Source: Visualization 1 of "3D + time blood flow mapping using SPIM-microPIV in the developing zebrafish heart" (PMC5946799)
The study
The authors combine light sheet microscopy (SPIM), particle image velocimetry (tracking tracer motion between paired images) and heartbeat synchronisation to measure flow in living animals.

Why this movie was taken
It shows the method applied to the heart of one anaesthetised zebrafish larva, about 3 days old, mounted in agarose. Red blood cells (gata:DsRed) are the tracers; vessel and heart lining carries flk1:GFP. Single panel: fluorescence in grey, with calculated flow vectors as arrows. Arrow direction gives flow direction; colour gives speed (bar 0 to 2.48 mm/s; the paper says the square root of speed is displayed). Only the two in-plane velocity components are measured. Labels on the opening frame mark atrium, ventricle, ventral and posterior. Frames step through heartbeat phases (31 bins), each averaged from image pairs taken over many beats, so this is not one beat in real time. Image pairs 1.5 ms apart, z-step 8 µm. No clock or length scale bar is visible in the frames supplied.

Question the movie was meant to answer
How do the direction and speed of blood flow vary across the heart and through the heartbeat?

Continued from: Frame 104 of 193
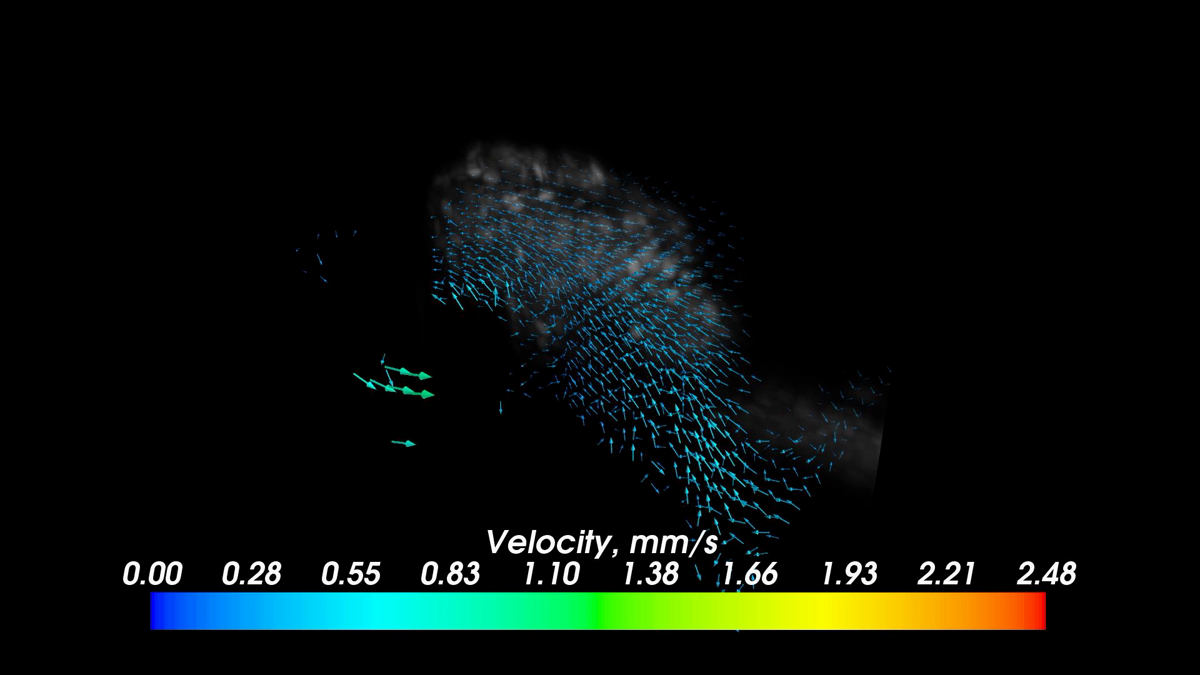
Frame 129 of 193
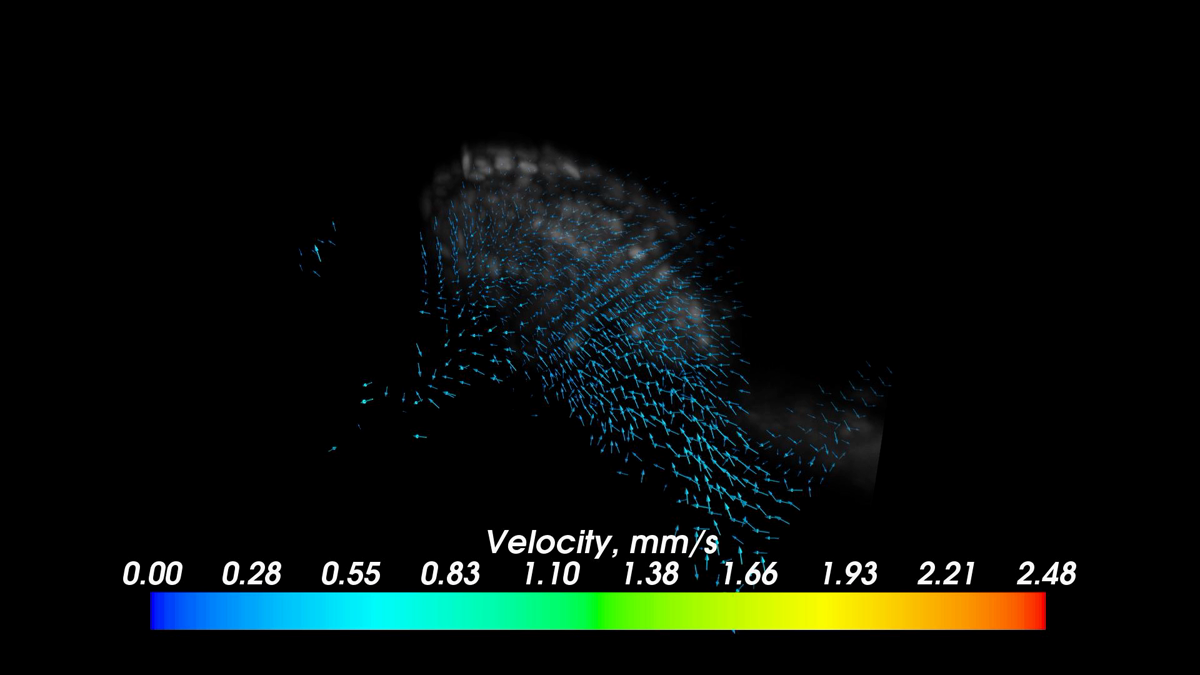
The heart has passed through a venous standstill with backflow between the chambers, and has probably begun filling the ventricle. Inflow at the atrium's dorsal-posterior end broke into slow, scattered motion with no coherent outward stream. Meanwhile, posterior-directed blood appeared in the gap between the chambers at about 0.8-0.9 mm/s, became denser at the atrium's anterior-dorsal edge, then faded. Beside it, blood entered the anterior atrium ventrally at up to 0.7 mm/s, so the backflow seems to fan out inside the chamber. This strengthens the case for a leak through the atrioventricular canal. The canal probably reopens or fails to seal before ventricular pressure has fallen; the immature valve at this age is known to leak (PMC6831700). The returning blood may help raise atrial pressure and stall the veins, although valve or wall recoil could contribute to the motion.

Blood in the gap then reversed. A sparse stream at about 0.4-0.6 mm/s now runs anteriorly from the atrium's edge to the ventricle, the first near-continuous link between the chambers. Venous inflow has recovered to about 0.4-0.6 mm/s on its earlier path. The relaxing ventricle probably draws blood from the atrium while venous blood replaces it, like the suction-driven early filling described in other zebrafish work (PMC2773122).

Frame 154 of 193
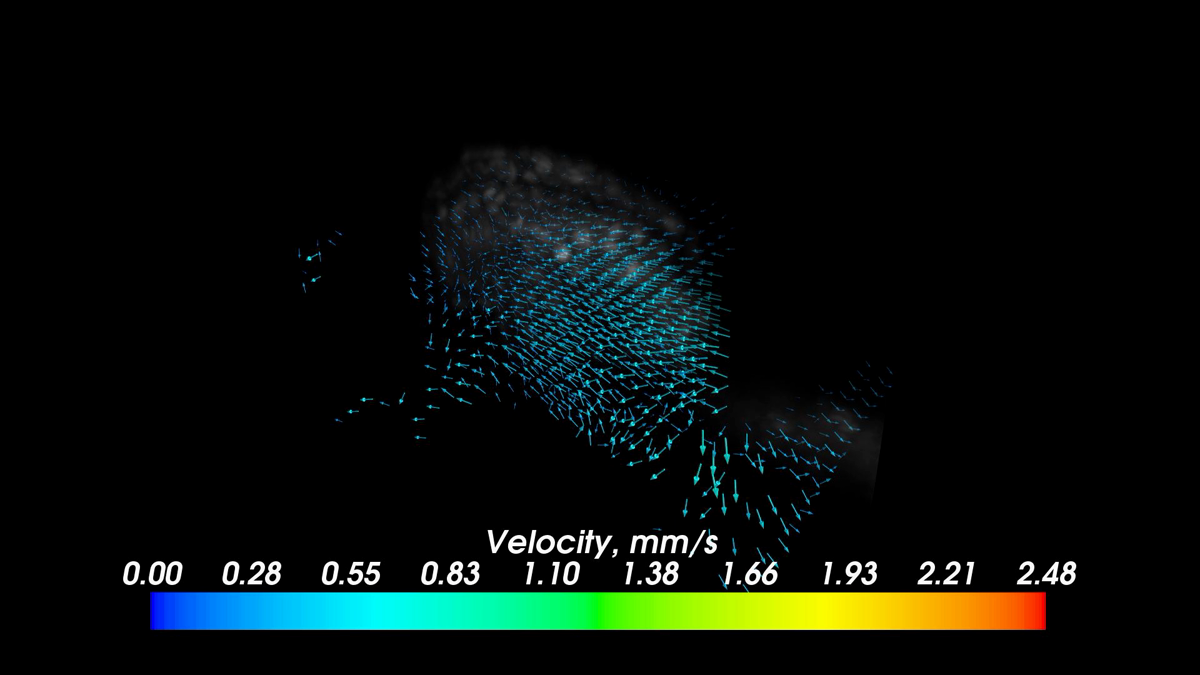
The atrium has begun to contract, starting near its venous end. Over the first half of the interval, venous blood kept entering at about 0.4-0.6 mm/s while the sparse stream to the ventricle continued. Inlet flow then slowed, became disordered and reversed dorsally, and now runs outward at about 0.6-0.7 mm/s.

At the same time, blood along the atrium's posterior wall speeds up to about 0.5-0.7 mm/s anteriorly and is now fastest next to that wall, whose edge of moving blood has pulled in slightly. An inflow jet would be fastest at the inlet, so the wall is probably squeezing blood both ways. In other zebrafish work, contraction starts at the venous pole, where the pacemaker cells lie (PMC3473062), which fits this starting place. Blood near the anterior wall is still slow.

This coherent outward stream supports venous reflux as the source of the opening posterior jet. The link to the ventricle remains sparse at about 0.5-0.7 mm/s, so forward transfer has not visibly surged, though out-of-plane flow could hide it.

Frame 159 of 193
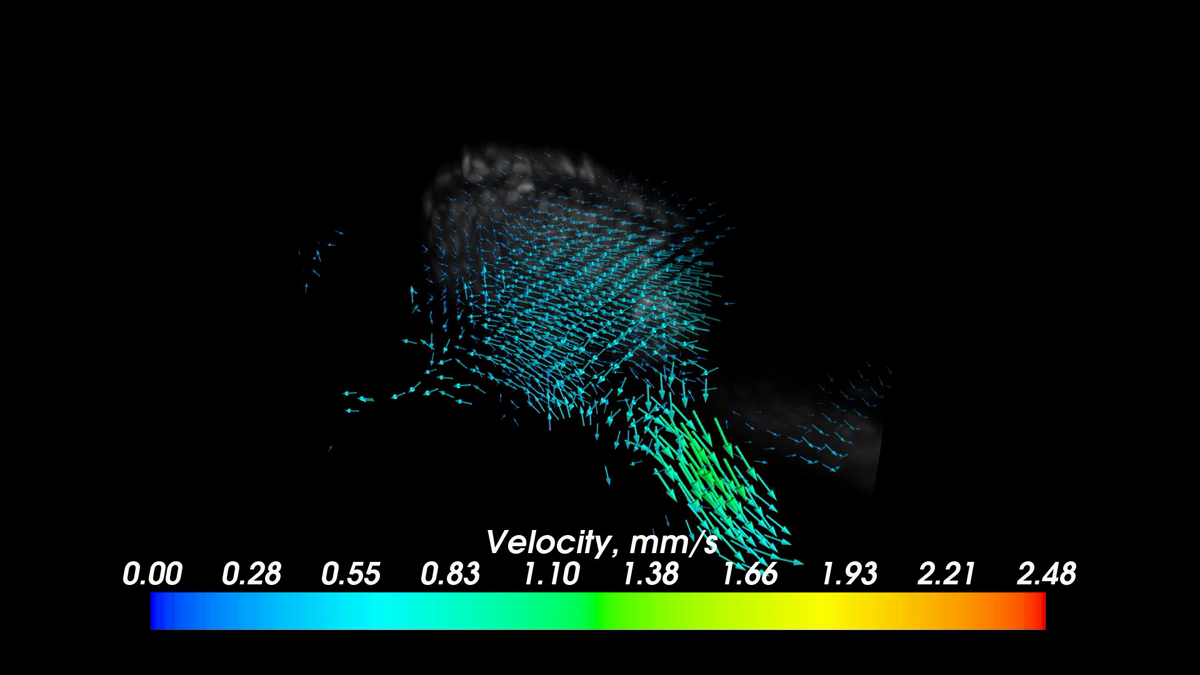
The atrium's contraction is strengthening, and much of the fast blood leaves through the open venous end. The patchy outward flow at the inlet has become a dense jet, rising from about 0.6-0.7 to 1.1-1.2 mm/s and running dorsally and posteriorly along the earlier inflow path in reverse. Reflux fits better than recoil, because the jet is orderly and fastest in its core.

Blood deeper in the atrium still moves anteriorly at about 0.5-0.8 mm/s, and the posterior edge of moving blood pulls in slightly further. The contracting wall therefore probably splits flow between inlet and chamber, with disordered blood marking the divide. The unsqueezed anterior part may still be taking up blood.

The link toward the ventricle is slightly denser, at about 0.6-0.7 mm/s, so forward transfer may be rising modestly. Reflux is faster in this plane, probably because the inlet offers less resistance, but speed alone does not give the volume sent each way.

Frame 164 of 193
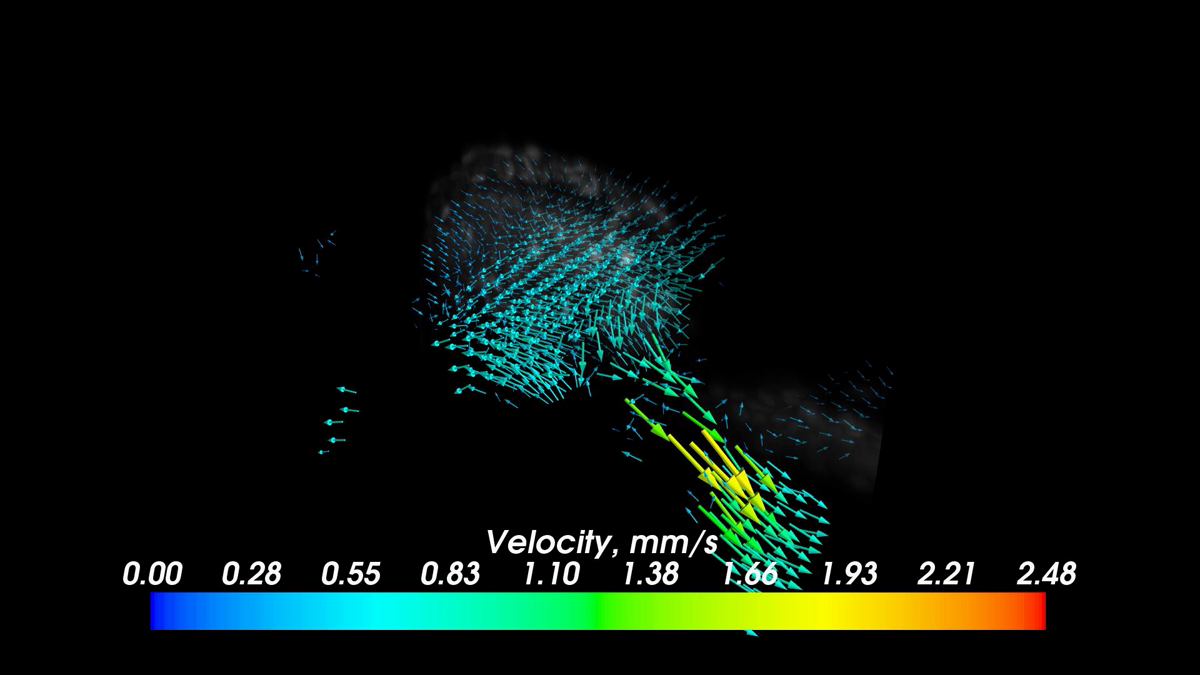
The atrium's contraction is spreading forward, and its reflux jet is sharpening. Outflow at the venous end rises from about 1.2 to 1.8-1.9 mm/s, but through a narrower core that slows to roughly 0.8-1.0 as it fans out posteriorly. The closing neck probably supplies part of that speed, so reflux volume may have risen less. The jet's direction now resembles the opening one, strengthening its reading as venous reflux, though it is still slower.

Inside the atrium, blood near the posterior wall has turned from anterior to dorsal, some of it toward the inlet, while the rest converges on the anterior-dorsal corner at about 0.6-0.8 mm/s. Slow blood at the anterior wall now points inward, so that part is probably beginning to squeeze rather than still taking up blood.

The mapped link to the ventricle has a gap, although a few vectors beyond it still run anteriorly at about 0.6-0.8 mm/s. Lost tracking or out-of-plane flow could explain this, so it does not show that the atrioventricular canal has closed.

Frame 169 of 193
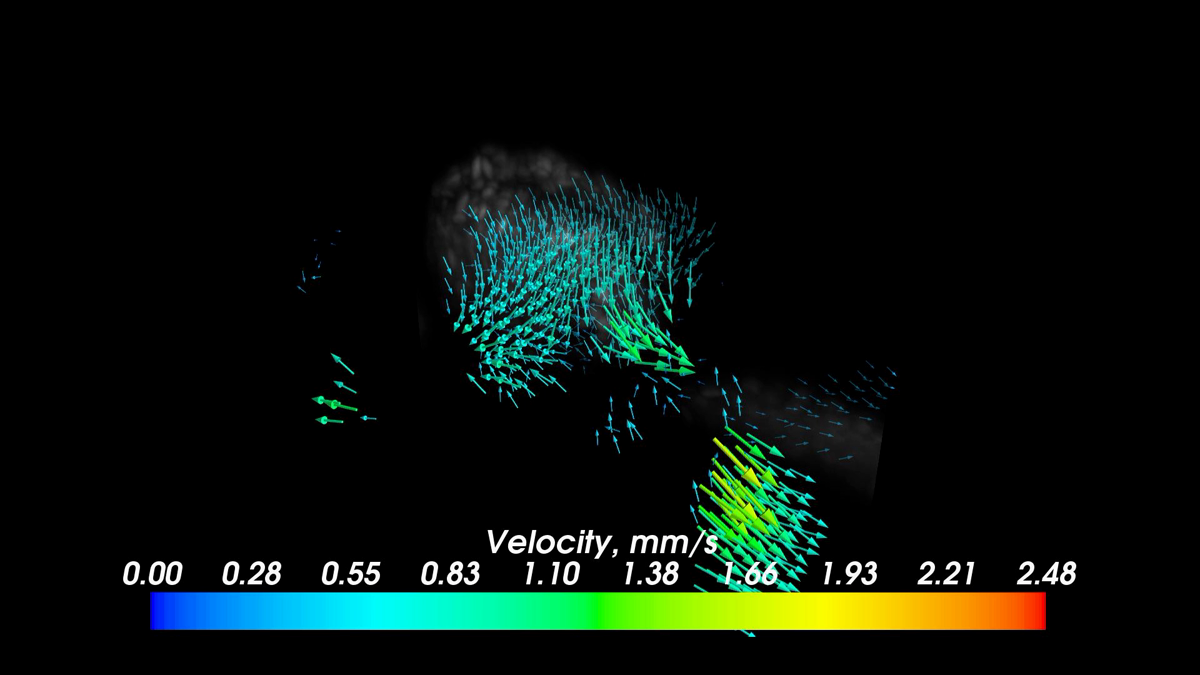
The atrium is now contracting across most of its wall, pushing blood both back toward the veins and forward toward the ventricle. Slow blood along its ventral and anterior walls has sped up to roughly 0.5-0.7 mm/s and turned inward, and the anterior edge of moving blood has pulled in. This supports my suspicion that the anterior part was beginning to squeeze. The flow splits: the posterior share turns toward the inlet at about 1.1-1.3 mm/s, while the rest heads for the anterior-dorsal corner.

Beyond the gap, the few vectors inside the ventricle run anteriorly and have risen from about 0.6-0.8 to 1.0-1.2 mm/s, the first clear sign of stronger forward transfer, though they are too few to give a volume.

Venous reflux eases slightly, to about 1.5-1.6 mm/s, but its core is broader. The neck now shows only sparse, slow vectors pointing mostly ventrally, perhaps from moving wall. It may be narrowing, but blood still streaming toward it makes lost tracking more likely than closure.

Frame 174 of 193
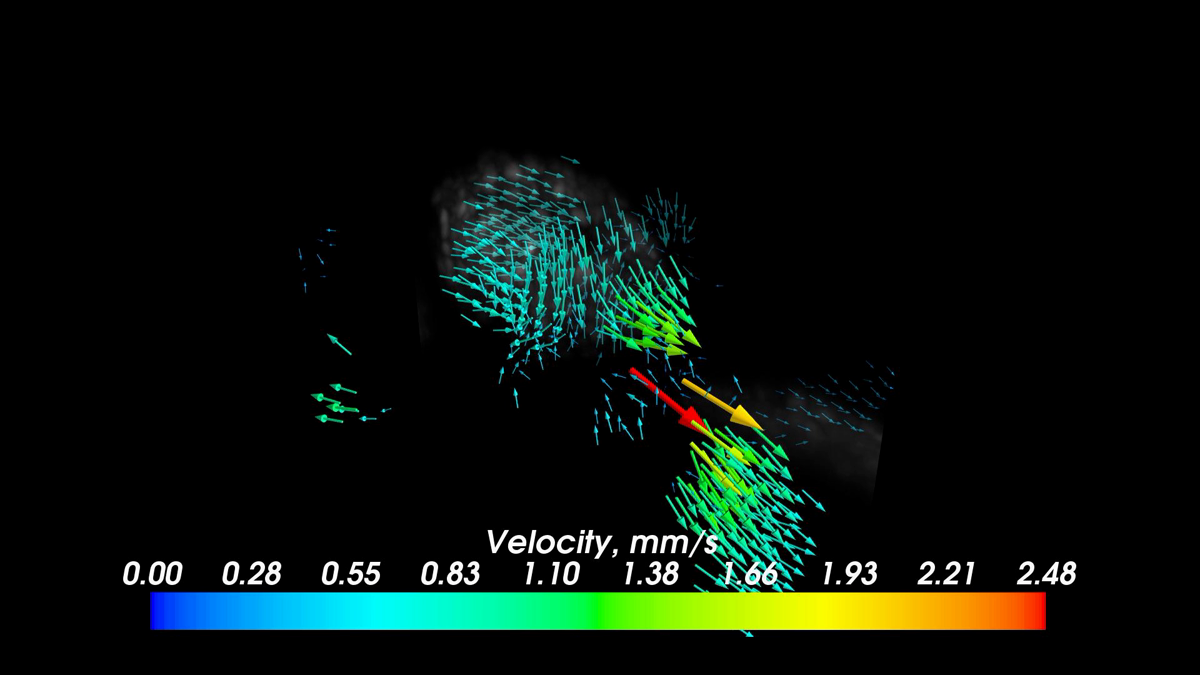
The atrium's contraction has swept through its anterior part, and more of the remaining blood is being driven back toward the veins. Blood in the anterior half, which had been heading for the anterior-dorsal corner, now mostly runs posteriorly at about 0.6-0.8 mm/s. Mapped blood has also withdrawn from that corner, as expected if the anterior wall pushes inward, and the fluorescent ventral margin has begun to move in. Some vectors now overlap that margin, so part of this motion may be wall.

The posterior share speeds up to about 1.4-1.5 mm/s as it converges on the neck. There, two vectors reach about 2.0 and 2.4 mm/s and line up with the reflux beyond, which supports lost tracking over closure at frame 169. Two vectors make the peak uncertain, but acceleration through a constriction fits. The wider jet stays mostly at 1.0-1.6.

The few vectors inside the ventricle hold near 1.0-1.1 mm/s and are only slightly more numerous. Filling therefore continues, but the map is too sparse to say whether forward transfer is rising or falling.

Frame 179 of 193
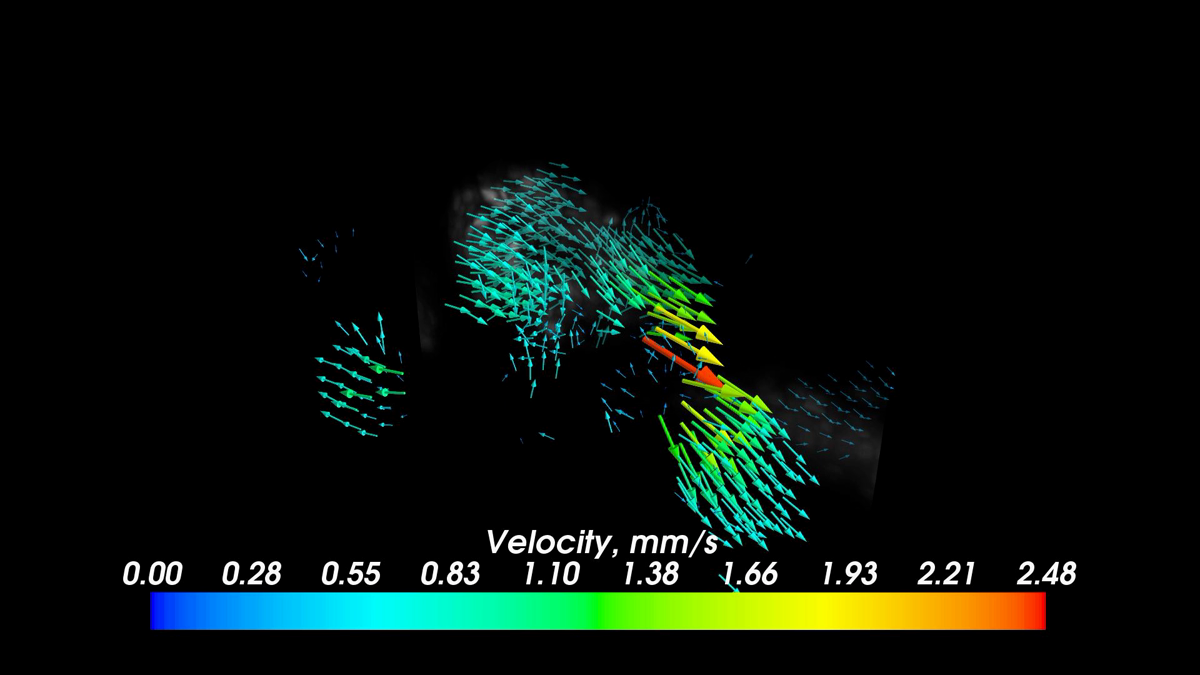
The atrium is near peak contraction, and nearly all its mapped blood now drains posteriorly toward the veins. Flow in the anterior half has aligned into one stream at about 0.6-0.9 mm/s, while its anterior edge pulls in further. Blood accelerates to 1.7-1.9 mm/s at the neck, with one vector near 2.4, then slows and fans out beyond. Several aligned vectors now bridge the neck, so acceleration through an open constriction no longer rests on two. This closely restores the opening pattern, making venous reflux the best reading of that jet.

Blood in the ventricle now occupies nearly three times the mapped area. It enters from the posterior side at up to about 1.1 mm/s, then slows to roughly 0.6-0.8 as it spreads anteriorly and ventrally, as expected for a filling chamber. The atrium is therefore sending blood forward and backward at once, although the feeding path between the chambers remains unmapped, probably because it runs out of plane or lacks trackable cells.

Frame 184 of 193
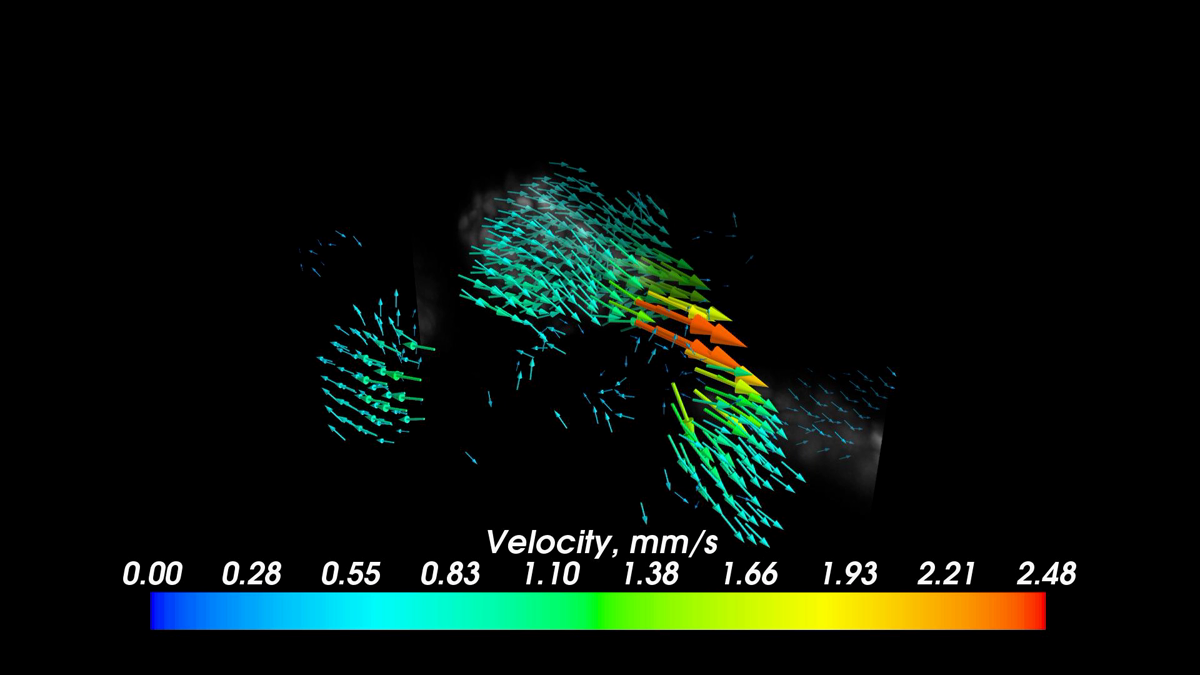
The atrium is late in its contraction and still tightening, squeezing its remaining blood into a stronger venous reflux. Blood along its dorsal side, which was moving ventrally or in disorder, has largely dropped out of the map, the anterior edge of moving blood has pulled in and the fluorescent ventral margin continues inward. What remains runs posteriorly as one aligned stream at about 0.6-1.0 mm/s, as expected from a chamber closing around its contents.

At the neck, several neighbouring vectors now reach about 2.3-2.4 mm/s. The highest speed has not risen, but the fast core is broader, so frame 179's lone fast vector was probably real. Beyond it, blood still slows to about 0.7-1.7 mm/s and fans out, so much of the peak reflects the constriction.

The ventricle keeps filling: blood enters at about 1.1 mm/s from the side facing the atrium, its mapped area nearly doubles, and it spreads anteriorly and ventrally. Because this accompanies atrial contraction, the opening frame's anterior ventricular flow was more likely filling than ejection.

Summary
The larval heart works as two pumps in series. The opening phase (frame 1) catches the atrium contracting, driving blood back through a narrow neck toward the veins at nearly 2.5 mm/s while the ventricle fills slowly. By frames 39-44 this stream has reversed, and the relaxing atrium refills along a broad venous current that peaks near 1.6 mm/s at frame 49 and fades through frame 104. Meanwhile, ventricular blood converges anteriorly and, after frame 49, its mapped area shrinks almost to nothing by frame 99, which fits ejection.

At frames 104-119 venous inflow stalls while blood runs from the ventricle toward and into the atrium at up to about 1 mm/s, probably a leak through the atrioventricular canal. By frame 129 inflow recovers at about 0.4-0.6 mm/s as a sparse stream links the chambers, probably early ventricular filling. From about frame 149-154 the atrium contracts, first near its venous end and by frame 169 across most of its wall. Reflux reaches 2.3-2.4 mm/s by frame 184 while the ventricle fills at up to 1.1 mm/s. That pattern closely matches frame 1, closing the cycle. If the phase steps are even, reflux occupies nearly a third of the beat.

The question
The movie answers this partly. Atrial flow is clear: blood enters from the dorsal-posterior side, sweeps ventrally and anteriorly at up to about 1.6 mm/s (frames 44-99), nearly stalls (109-119), resumes weakly (129-139), and reverses toward the veins during contraction (149-184, 1 and 34). Speed is highest at the inlet during filling and at the neck during contraction, and slower in the wider atrium and beyond the neck.

Ventricular flow is less certain. It runs mostly anteriorly in both apparent ejection (44-99) and filling (169-184, 1), at roughly 0.3-1.1 mm/s, with a brief reversal between (104-114). The atrioventricular passage and outflow tract are not resolved, tracers are sparse, and through-depth flow is unmeasured, so true speeds may be higher and volumes are unknown.

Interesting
1. The contracting atrium sends its fastest visible flow backward (frames 159-184). In modelling of the younger, tube-stage heart, the next wave from the inflow tract was described as preventing such return (PMC3751826), so the venous inlet may lack an effective seal at this age. I am fairly confident of reflux, but not of its volume. Three-component flow mapping with labelled inlet walls, repeated at later ages, would measure the refluxed fraction.

2. Backward flow appears in the ventricle, then in the gap and the anterior atrium, just as ejection ends and venous inflow stalls (frames 104-119). An atrioventricular leak is the likeliest cause, and others report flow reversal across the valves at the end of systole at 3 days (PMC8284633). The leak may itself help stall the veins by raising atrial pressure. Confidence is moderate for the leak and low for the cause of the stall, because few vectors show it. Fast imaging of labelled valve cells with blood, in normal and valve-defective larvae, would test both.

3. Squeezing starts near the venous end, and the divide between forward and backward flow moves anteriorly until most mapped atrial blood runs backward (frames 154-179). The travelling contraction may set how blood is split between the chambers. I am moderately confident of the sequence, less of the cause. Calcium imaging combined with flow mapping, while optically pacing from either end, would test it.

